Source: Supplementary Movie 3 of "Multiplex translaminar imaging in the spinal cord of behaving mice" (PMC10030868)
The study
The authors build a small wearable one-photon fluorescence microscope and implant a 0.7 mm reflective glass microprism in the mouse lumbar spinal cord, so that cells at different dorsoventral depths (laminae) are seen in one side-on view in awake animals.

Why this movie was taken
It is a pinch trial, with a noxious tail pinch (over 500 g, about 1-2 s), in an awake GFAP-GCaMP6f mouse, whose astrocytes express the calcium sensor GCaMP6f (brighter when calcium rises; shown in grey). Top left: behaviour video of the mouse, with the wearable microscope, on a spherical treadmill. Bottom left: simultaneous fluorescence through the prism, dorsal up and ventral down, about 75 µm from the prism face, four weeks after implantation, acquired at about 42.3 fps. Right: raw zoom-ins of boxes 1-3. The printed clock appears to read min:s:hundredths, from about 5 to 24.5 s. Scale bars are drawn, but their lengths are not given in the text available here.

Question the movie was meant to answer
Does astrocyte calcium change around a tail pinch, and if so when, where along the dorsoventral axis, and for how long?

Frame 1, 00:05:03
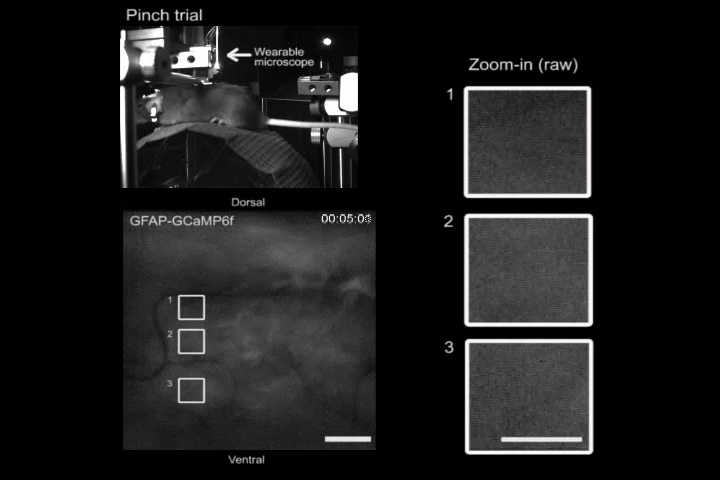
The tissue here is the dorsal side of the lumbar spinal cord, seen side-on, where astrocytes tile the space between neurons, synapses and blood vessels. Only the astrocytes carry GCaMP6f, so brightness reports their cytosolic calcium, blurred in one-photon imaging by light from cells out of focus. In other work, astrocyte calcium rises mainly when transmitters activate Gq-coupled receptors and IP3 releases calcium from the endoplasmic reticulum, usually more slowly and for longer than neuronal firing.

A noxious tail pinch will excite nociceptors that enter the cord mostly caudal to these segments. Lumbar astrocytes would therefore probably be recruited through intersegmental circuits, by noradrenaline released from descending locus coeruleus fibres during arousal, or by activity accompanying the escape movement. The side view tests whether superficial and deeper laminae respond together.

For now the astrocytes look close to rest: all three boxed depths are dim and nearly uniform, with no bright cell standing out. The patchy glow elsewhere probably reflects uneven expression and resting calcium, though one frame cannot exclude local activity. Dark, branching lines are probably vessels, whose haemoglobin absorbs light. The mouse is on the treadmill with its tail extended and no pinch evident, so this frame serves as a provisional baseline.

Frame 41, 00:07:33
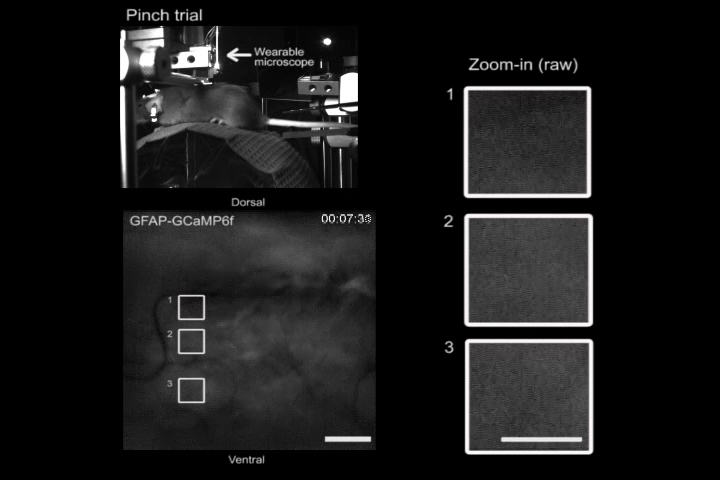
The astrocytes drift gently downward in calcium while the stimulus approaches, so rest here is not perfectly flat. Between 5 and 7.5 s the tissue dims everywhere by roughly 15-20%, box 1 by about 17%, box 2 by 10% and box 3 by 7%, with the vessels in unchanged position and focus. This is probably the tail of earlier spontaneous or arousal-linked activity being cleared, although a change in blood volume or early bleaching could contribute. No cell or process brightens, and the pattern stays smooth.

An instrument, probably the forceps, comes in behind the mouse from about 6.6 s, and by 7.25 s its open arms lie above and below the tail, without clear sign that they have closed. The mouse keeps its posture, with no visible flinch or step, so nociceptors have probably not yet been strongly driven. Seeing or hearing the approach could in principle arouse the animal and release noradrenaline in the cord, but calcium is falling rather than rising so far. Because astrocyte responses can lag their trigger by a second or more, the last few hundred milliseconds cannot yet rule out one.

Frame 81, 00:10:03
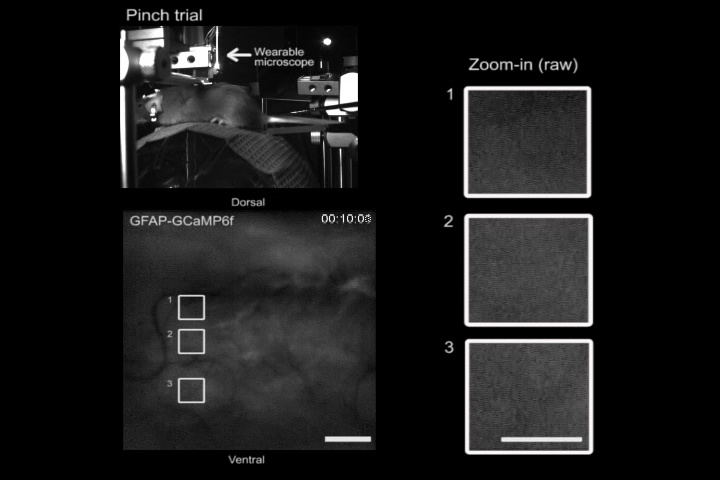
The astrocytes remain near resting calcium while the noxious stimulus is only now beginning or about to begin. The instrument's arms stay around the tail for more than two seconds. The upper arm then descends gradually from about 9.3 s, and by 10.0 s the tail between the arms has lost much of its brightness as the gap narrows. Closure is probably starting, though the force cannot be judged from this view. The mouse keeps its hindpaw and back in place, so no withdrawal is visible yet.

The earlier downward drift has stopped: all depths reach a minimum near 8 s and regain about 3-9% by 9.5 s, without any cell or process standing out and without a shift of the vessels. That is no larger than the slow wander already seen before the arms arrived. Having the arms near the tail for this long, perhaps lightly touching it, therefore did not evoke a clear astrocyte response, which makes anticipation or the approach alone a less likely trigger of any large rise. If the pinch has just begun, a Gq-IP3 response would not be expected to show yet.

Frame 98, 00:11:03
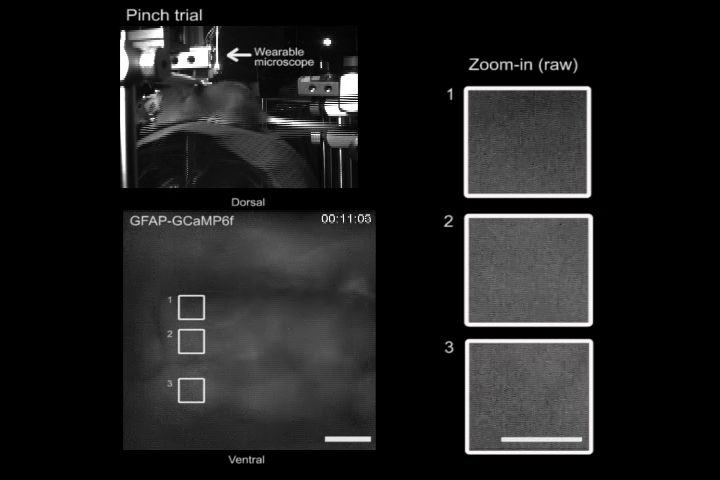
The nociceptive input has now driven the mouse into an escape response, and the deeper astrocytes may be starting to respond, though motion still blurs the evidence. The head and forebody begin to shift at about 10.2-10.3 s. The hindpaws step and the treadmill spins fast from about 10.6 s, when the forceps arms are almost at their closest. This order fits a pinch that tightened from about 10 s, with spinal and brainstem circuits recruiting motor neurons within a few hundred milliseconds. The upper arm lifts sharply off the tail at 10.8-10.9 s, so firm compression probably lasted just under a second.

All three boxed depths step up together at 10.75 s, in the very frame in which the vessels lose their outlines. That first jump is probably cord motion and defocus spilling light into darker places such as box 1, because it is too abrupt for Gq-IP3 signalling. From about 10.9 s, however, boxes 2 and 3 and the tissue at box 3's depth go on brightening although the blur stays about constant, while box 1 and the most dorsal tissue gain little. This could be an early calcium rise that favours deeper astrocytes. Brightness that grows once the vessels sharpen would confirm it.

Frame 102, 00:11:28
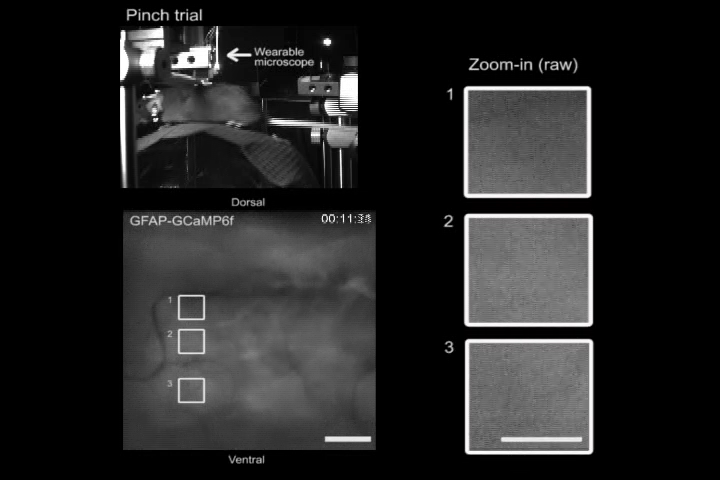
The astrocytes are now probably in a genuine calcium rise, a little over a second after the likely start of the pinch. The vessel beside the boxes is traceable again from about 11.2 s, yet all three depths and the surrounding tissue brighten further in every frame. That is the result that favours calcium over defocus, although the cord may not have returned to exactly its original plane.

The rise is diffuse, with no single cell leading, but it is not quite simultaneous across depth. Box 3 and the tissue at its level have covered about two-fifths of their eventual climb, box 2 about a third, box 1 about a quarter and the most dorsal tissue about a fifth. Deeper astrocytes therefore lead by perhaps 0.1-0.2 s. A signal reaching many astrocytes together, such as noradrenaline acting on α1 receptors, would fit the breadth; in mouse dorsal horn, astrocyte responses to injected formalin depend on this descending pathway [PMC8108464]. The deep lead could mean that local locomotor circuits add drive there first. Large astrocyte events after hard tail pinch began later, at about 3.8 s, in an earlier dorsal-window study [PMC4853475].

The forceps are swept clear of the tail by 11.25 s and the treadmill slows as the hindpaws settle on it. If calcium keeps climbing now, the response is outlasting its stimulus.

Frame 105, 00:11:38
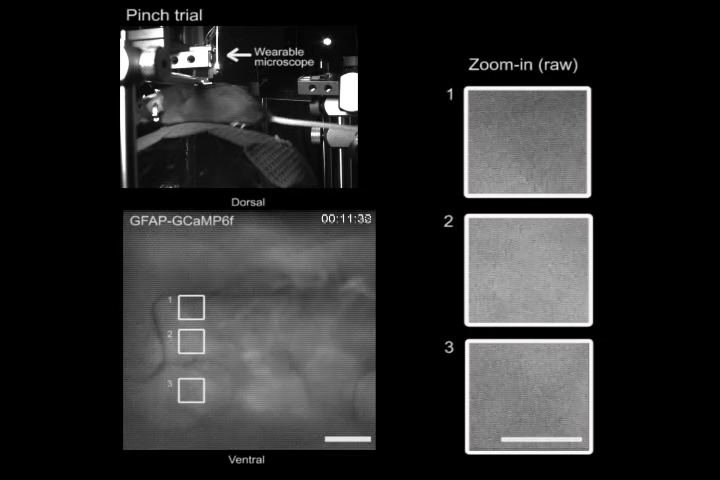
The astrocyte calcium rise is now building at all three depths, with no pinch visible any longer: the tail lies clear of the instrument and the hindpaws rest on the treadmill. Over about 0.2 s the boxes brighten step by step while the neighbouring vessel stays traceable in nearly the same place, so motion adds little. A progressive climb in a nearly still animal strengthens the case for calcium and shows the response outlasting its trigger.

Box 2 is brightest, and box 1, the most dorsal, has a ventral part brighter than its dorsal edge. Relative to their own eventual peaks, the cells around box 3 are still ahead and box 1 and the tissue dorsal to it are behind, by roughly 0.1-0.2 s. The more superficial astrocytes therefore seem to follow slightly later, although scattered light smooths the boundary between depths. An offset this short across the whole field is too fast for most waves passed from cell to cell, so it still favours a shared signal, probably noradrenaline, acting through IP3-driven release from each cell's own stores, with deeper cells reached or driven a little earlier.

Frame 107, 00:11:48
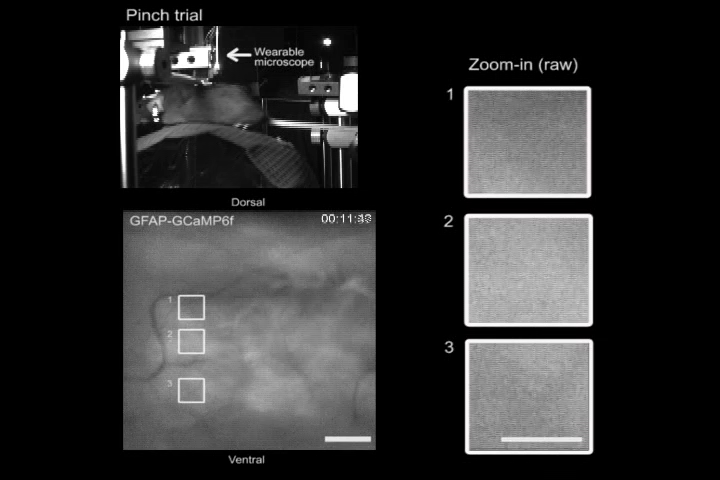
The astrocyte calcium rise keeps climbing and now involves nearly the whole imaged cord, about 1.6 s after the likely start of the pinch. All three boxes brighten by a further 10% or so within an eighth of a second, as does the tissue dorsal to the horizontal vessel and on the far side of the vessel beside the boxes. The vessels keep their place and remain traceable under the brighter haze, so defocus is now a poor explanation. Extra blood would be expected to absorb light and dim the tissue.

Box 2 remains brightest and the dorsal edge of box 1 dimmest. No sharp front moves between laminae, but the small ventral lead persists: the deeper tissue is further along its own rise than the tissue around and dorsal to box 1. GCaMP6f is fast enough that this climb probably follows calcium building up as IP3 releases stores across many cells, and as out-of-focus neighbours add their light. The mouse stays settled, so ongoing running is not needed to sustain the rise.

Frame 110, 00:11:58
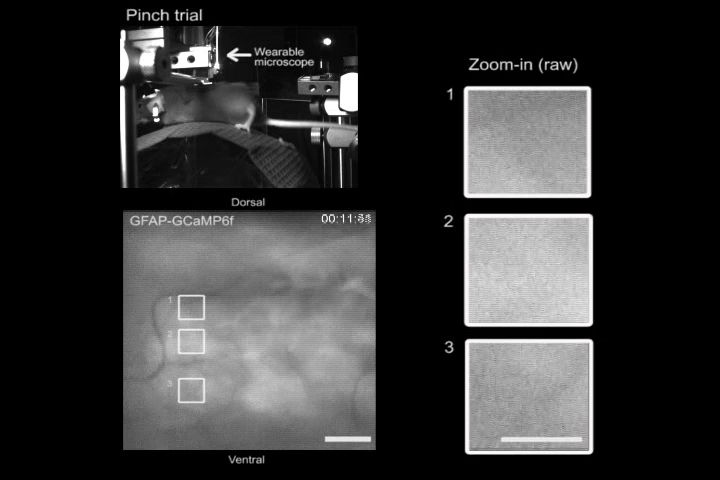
The astrocyte calcium rise continues at all three depths, and the mouse now makes a new hindlimb movement. Boxes 1 and 2 brighten most clearly, while box 3 gains less. Box 1 is still dimmest along its dorsal edge but is narrowing its gap with box 2, so the superficial astrocytes are probably following the same rise with a small lag or lower gain. Light scattered from deeper cells could also produce this.

The rump lifts and one hindlimb straightens, with the paw still planted on the treadmill and the tail shifting. The mouse is therefore no longer settled, probably because spinal and brainstem circuits are still excited after the pinch. Calcium was already climbing before this posture change, so the movement cannot have started the rise, though it may add to it. Vessel outlines soften slightly, and cord motion may contribute to this latest step. No sign of a plateau or decline is visible.

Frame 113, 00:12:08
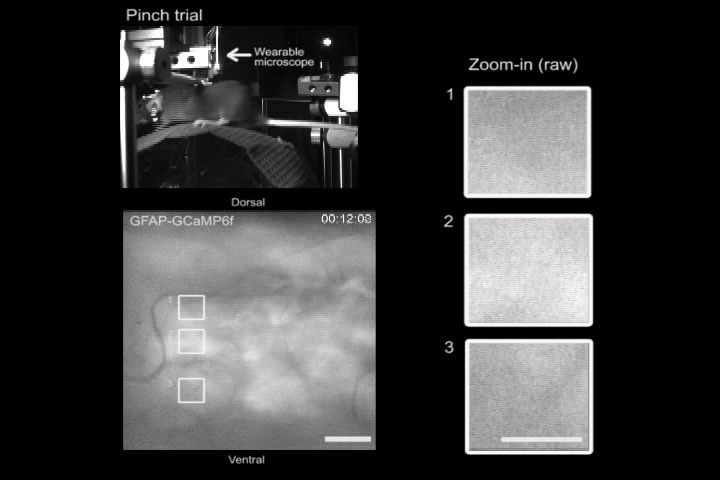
The astrocyte calcium rise continues in the superficial and middle levels as the mouse brings its hindlimbs forward, while the deepest box begins to level off. The extended hindlimb leaves its rearward foothold, and within about 0.2 s both hindpaws appear to be planted under the belly, with the rump hunched and the head moving. The straightened leg seen just before was therefore probably the push-off of a step or hop, with lumbar circuits then switching from extensor to flexor motor drive.

Boxes 1 and 2 gain clearly, with box 2 still brightest, but box 3 gains only about half as much and each of its steps is smaller than the last. The cells that led the rise are thus nearing their crest first, while tissue dorsal to the boxes is still climbing. The response is broad, without a sharp front, and the vessel stays in place, which argues against cord motion as the cause. Locomotor activity could now be adding transmitter or potassium signals to the earlier drive, but the climb shows no distinct change tied to the step, so a shared arousal signal such as noradrenaline remains the simpler guess.

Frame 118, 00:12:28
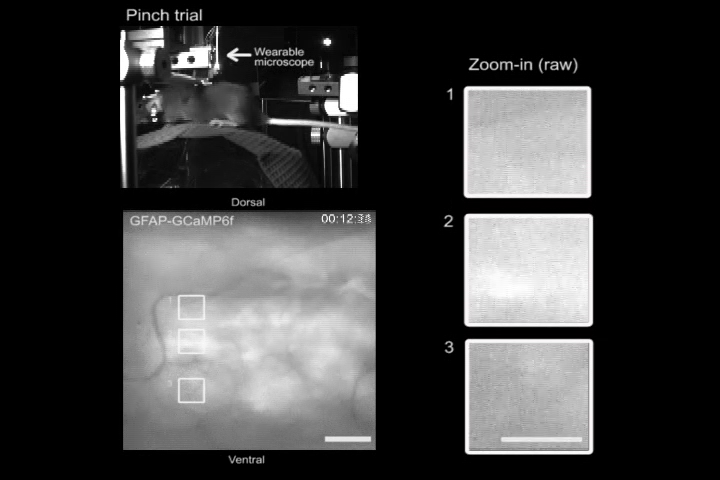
The astrocyte calcium rise is cresting from the deeper tissue upward, about 2.3 s after the likely start of the pinch. Box 3 has been flat since about 12.1 s and box 2 is at its highest now, while box 1 and the tissue dorsal to it are still brightening. The depth order seen early in the rise is therefore repeated at the peak, which supports a real lag of a few tenths of a second between deeper and more superficial astrocytes.

Some local structure also appears: the ventral part of box 2, on the side nearest the vessel, gradually becomes about 4-5% brighter than the rest of the box. It may be a group of astrocytes with stronger IP3-driven release or simply better in focus; its edges are too soft to call it a single cell. No front moves away from this patch, so a shared drive such as noradrenaline remains more likely than cell-to-cell spread.

The hindpaws stay planted and move tailward with the treadmill surface, as in a stance-phase push, then appear nearly still. The nearby vessel stays in place, so cord motion contributes little.

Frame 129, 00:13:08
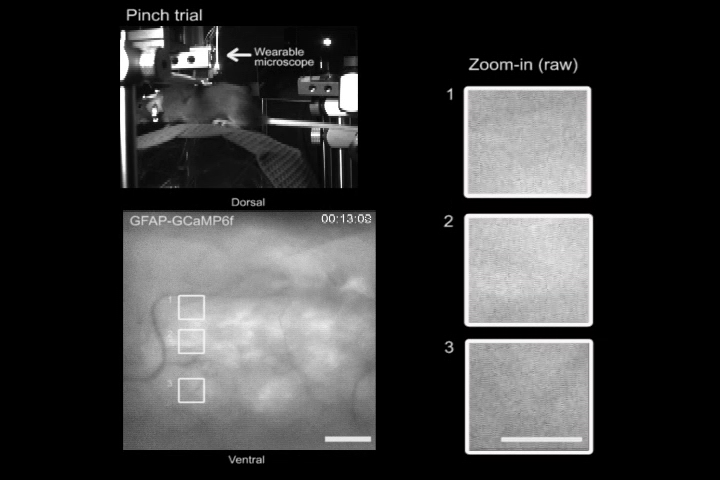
The astrocytes have passed their calcium peak and are beginning to recover. The crest moves up through the cord: box 3 peaks at about 12.2 s, box 2 at 12.3 s, box 1 at 12.5 s, and the tissue farther from the vessel near box 1's level and dorsal to it at about 12.6 s. At peak, brightness above the pre-pinch level is about 1.7-fold in box 3, 2.5-fold in box 2 and 3.3-fold in box 1, although display scaling and scattered light limit that comparison.

All three boxes then dim gradually, as does the surrounding tissue, with deeper levels falling first. The compact patch in box 2 fades in place. An orderly shift of only about 0.3 s over the whole field fits a shared drive that engages deeper astrocytes slightly earlier better than a slow wave passed between cells. The nearby vessel stays in place throughout, so defocus is an unlikely cause of the decline. Calcium is probably falling because the transmitter drive and IP3 production wane while SERCA pumps refill the endoplasmic reticulum and plasma-membrane pumps export the rest. Box 2 remains brightest and box 3 dimmest, and recovery looks incomplete.

The hindpaws stay planted while the tail still shifts, so the decline accompanies a calmer posture but not complete stillness.

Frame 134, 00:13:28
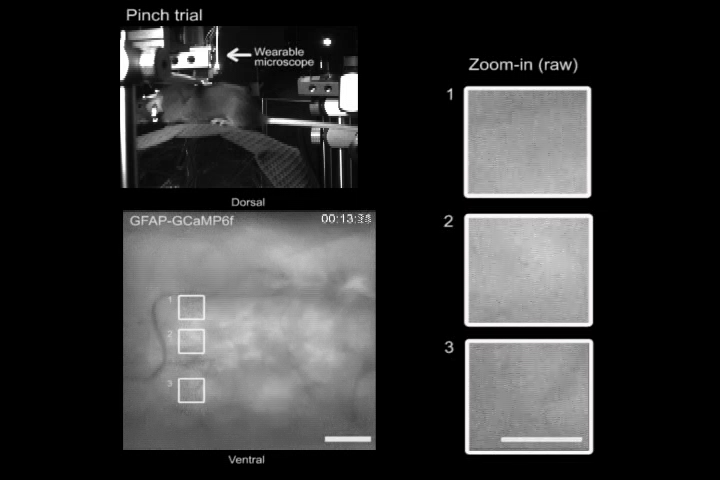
The astrocytes are continuing to recover, with calcium falling at all three depths. Over about 0.3 s box 1 dims by some 15% and boxes 2 and 3 by about 10% each, while the tissue dorsal to the horizontal vessel loses only about 7%. The vessel beside the boxes keeps its position and outline, so clearance of calcium remains a better explanation than defocus.

Box 1 darkens most, as expected from its larger rise. Within box 2 the ventral part and the side nearest the vessel fade fastest, leaving the brightest remnant toward its dorsal side, away from the vessel. Local differences in pump activity, residual IP3 or GCaMP6f expression could produce this pattern, as could changing scattered light from neighbouring cells. No edge travels between the boxes, which suggests that each region is clearing its own calcium.

The hindpaws stay planted and the tail moves only slightly, so no new stepping accompanies the decline.

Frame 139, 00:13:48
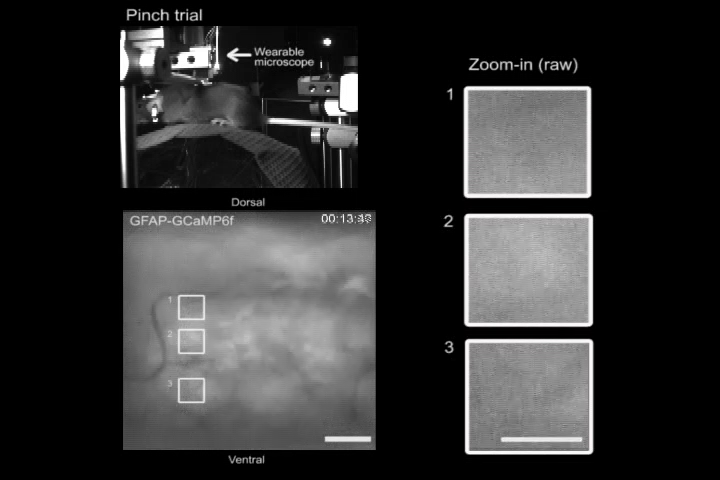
The astrocytes keep clearing calcium, about 3.6 s after the likely start of the pinch. Box 1 dims in small successive steps over 0.3 s, most strongly in its dorsal half, and is now level with box 3 in brightness. Box 2 fades more mildly and keeps its brighter remnant, while box 3 changes least. Of the three sites, the most dorsal is therefore losing its signal fastest, perhaps because its astrocytes receive less residual drive or pump calcium out sooner, though it may also be losing light scattered from fading neighbours. The tissue dorsal to the horizontal vessel does not share this speed and fades slowly.

In other work GCaMP6f releases calcium within a few hundred milliseconds, so a decline lasting more than a second probably follows cytosolic calcium itself, as IP3 production wanes and SERCA refills the stores. The vessel stays in place, and brighter patches persist in the tissue between boxes 1 and 3, farther from that vessel, so recovery is uneven. The mouse holds its posture, with no new movement to renew the drive.

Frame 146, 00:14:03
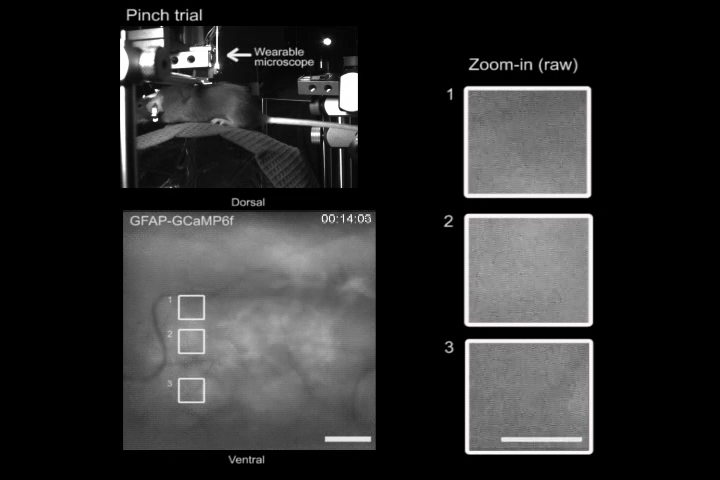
The astrocytes continue to lower their calcium about 4 s after the likely start of the pinch, and most of the imaged cord now takes part. All three boxes end dimmer, box 1 most clearly and from its dorsal side, so that it now nearly matches box 3, while box 2 stays brightest. Tissue dorsal to the horizontal vessel fades too, leaving the strongest remaining glow at intermediate depth, level with boxes 1 and 2 and away from the nearby vessel. Those cells may have had more IP3 drive, slower clearance or simply higher resting signal from GCaMP6f expression.

The bright patches noted there earlier now look softer, so compression had probably sharpened their edges. Fine vessels between boxes 2 and 3 and across the deeper tissue are readily traced, which argues against defocus as the cause of dimming. With the hindpaws planted and no new step, waning transmitter drive and continued SERCA and membrane pumping remain the likeliest explanation.

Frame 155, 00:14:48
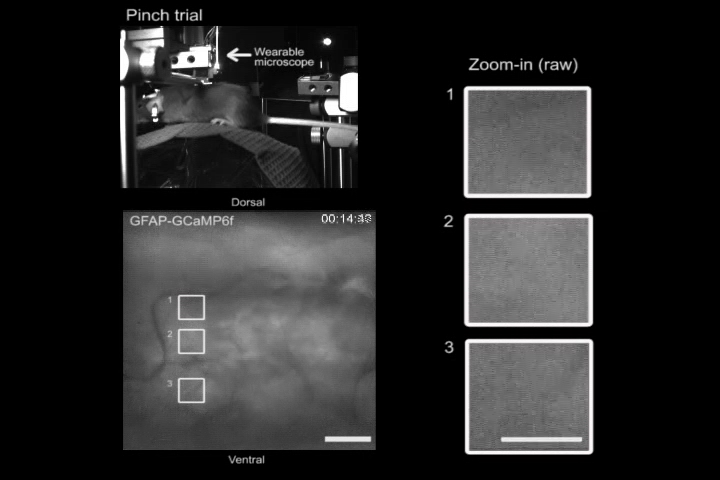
The astrocytes are still clearing calcium about 4.6 s after the likely start of the pinch, and the decline is steady across depths. All three boxes dim gradually over 0.55 s, box 1 by about 15% and box 3 by about 10%, so box 1 now sits below box 3 while box 2 stays brightest. The boxes have lost more than half of their peak rise by this point. The recovery has lasted more than 2 s, longer than the visible climb to the peak, as would be expected if residual IP3 keeps leaking calcium from the stores while SERCA and membrane pumps remove it.

Tissue dorsal to the horizontal vessel fades more slowly, keeping more than half of its own rise, so recovery does not simply speed up toward the dorsal surface. The glow at intermediate depth away from the boxes weakens but persists, so those cells probably have slower clearance or more GCaMP6f. The vessel beside the boxes holds its place, so defocus does not explain the trend. The mouse keeps its hindpaws planted, with no step or second pinch to renew the drive.

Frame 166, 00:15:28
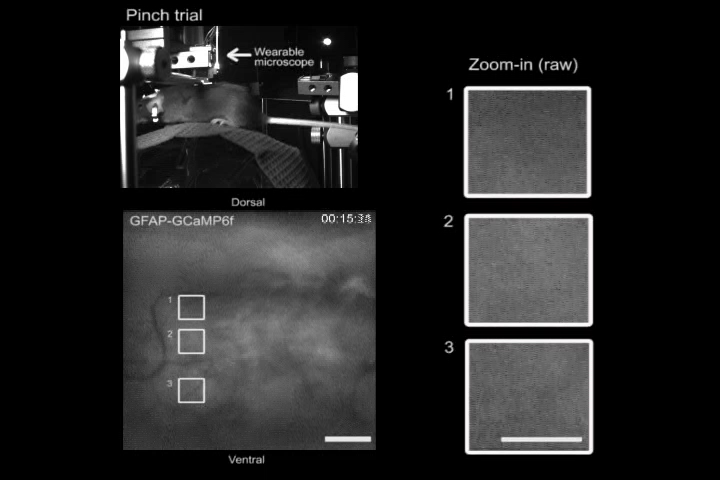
The astrocytes continue their slow recovery, more than 5 s after the likely start of the pinch. Between 14.6 and 15.3 s the three boxes and the surrounding cord each lose a further 12-16% of their brightness while the nearby vessel stays in place, as expected if SERCA and membrane pumps are still removing calcium. Box 2 remains brightest, box 3 changes least, and box 1 is now clearly the dimmest. The persistent glow at intermediate depth fades but keeps its pattern, so no new front or local event appears.

Box 1 was also the dimmest of the three before the pinch, with a dark dorsal edge next to the horizontal vessel. Its return to last place is therefore the resting order reappearing as its large extra signal drains away, rather than a new event there. Because the starting brightness differs between boxes, speed of clearance is better judged as the share of each box's own rise that remains: by now about a quarter in boxes 1, 2 and 3 alike. The hindpaws stay planted, with no new step.

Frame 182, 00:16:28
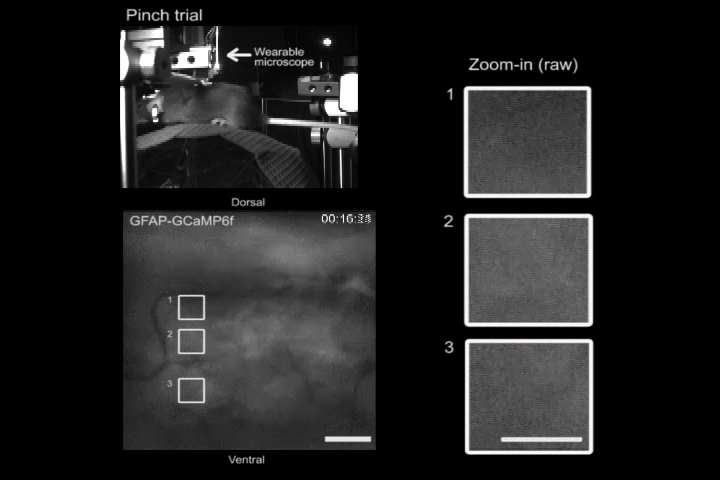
The astrocytes keep lowering their calcium about 6.3 s after the likely start of the pinch, and recovery from the peak has now lasted roughly 4 s. Over this second the whole cord dims gradually, including the tissue dorsal to the horizontal vessel, which lags behind the rest. The persistent glow at intermediate depth also loses much of its strength, so those cells probably share the recovery above a higher resting GCaMP6f signal rather than holding a separate plateau.

Boxes 2 and 3 dim by about 15% and box 1 by about 20%, evenly from its dorsal edge to its ventral side. Box 1's dark dorsal border has the same form as before the pinch, so it is probably the standing shadow of the horizontal vessel, uncovered again as calcium falls. Fine vessels in the deeper tissue stand out better, probably because less out-of-focus astrocyte light veils them. That argues against defocus. The hindpaws stay planted, so no new movement visibly renews the drive while pumps finish clearing calcium.

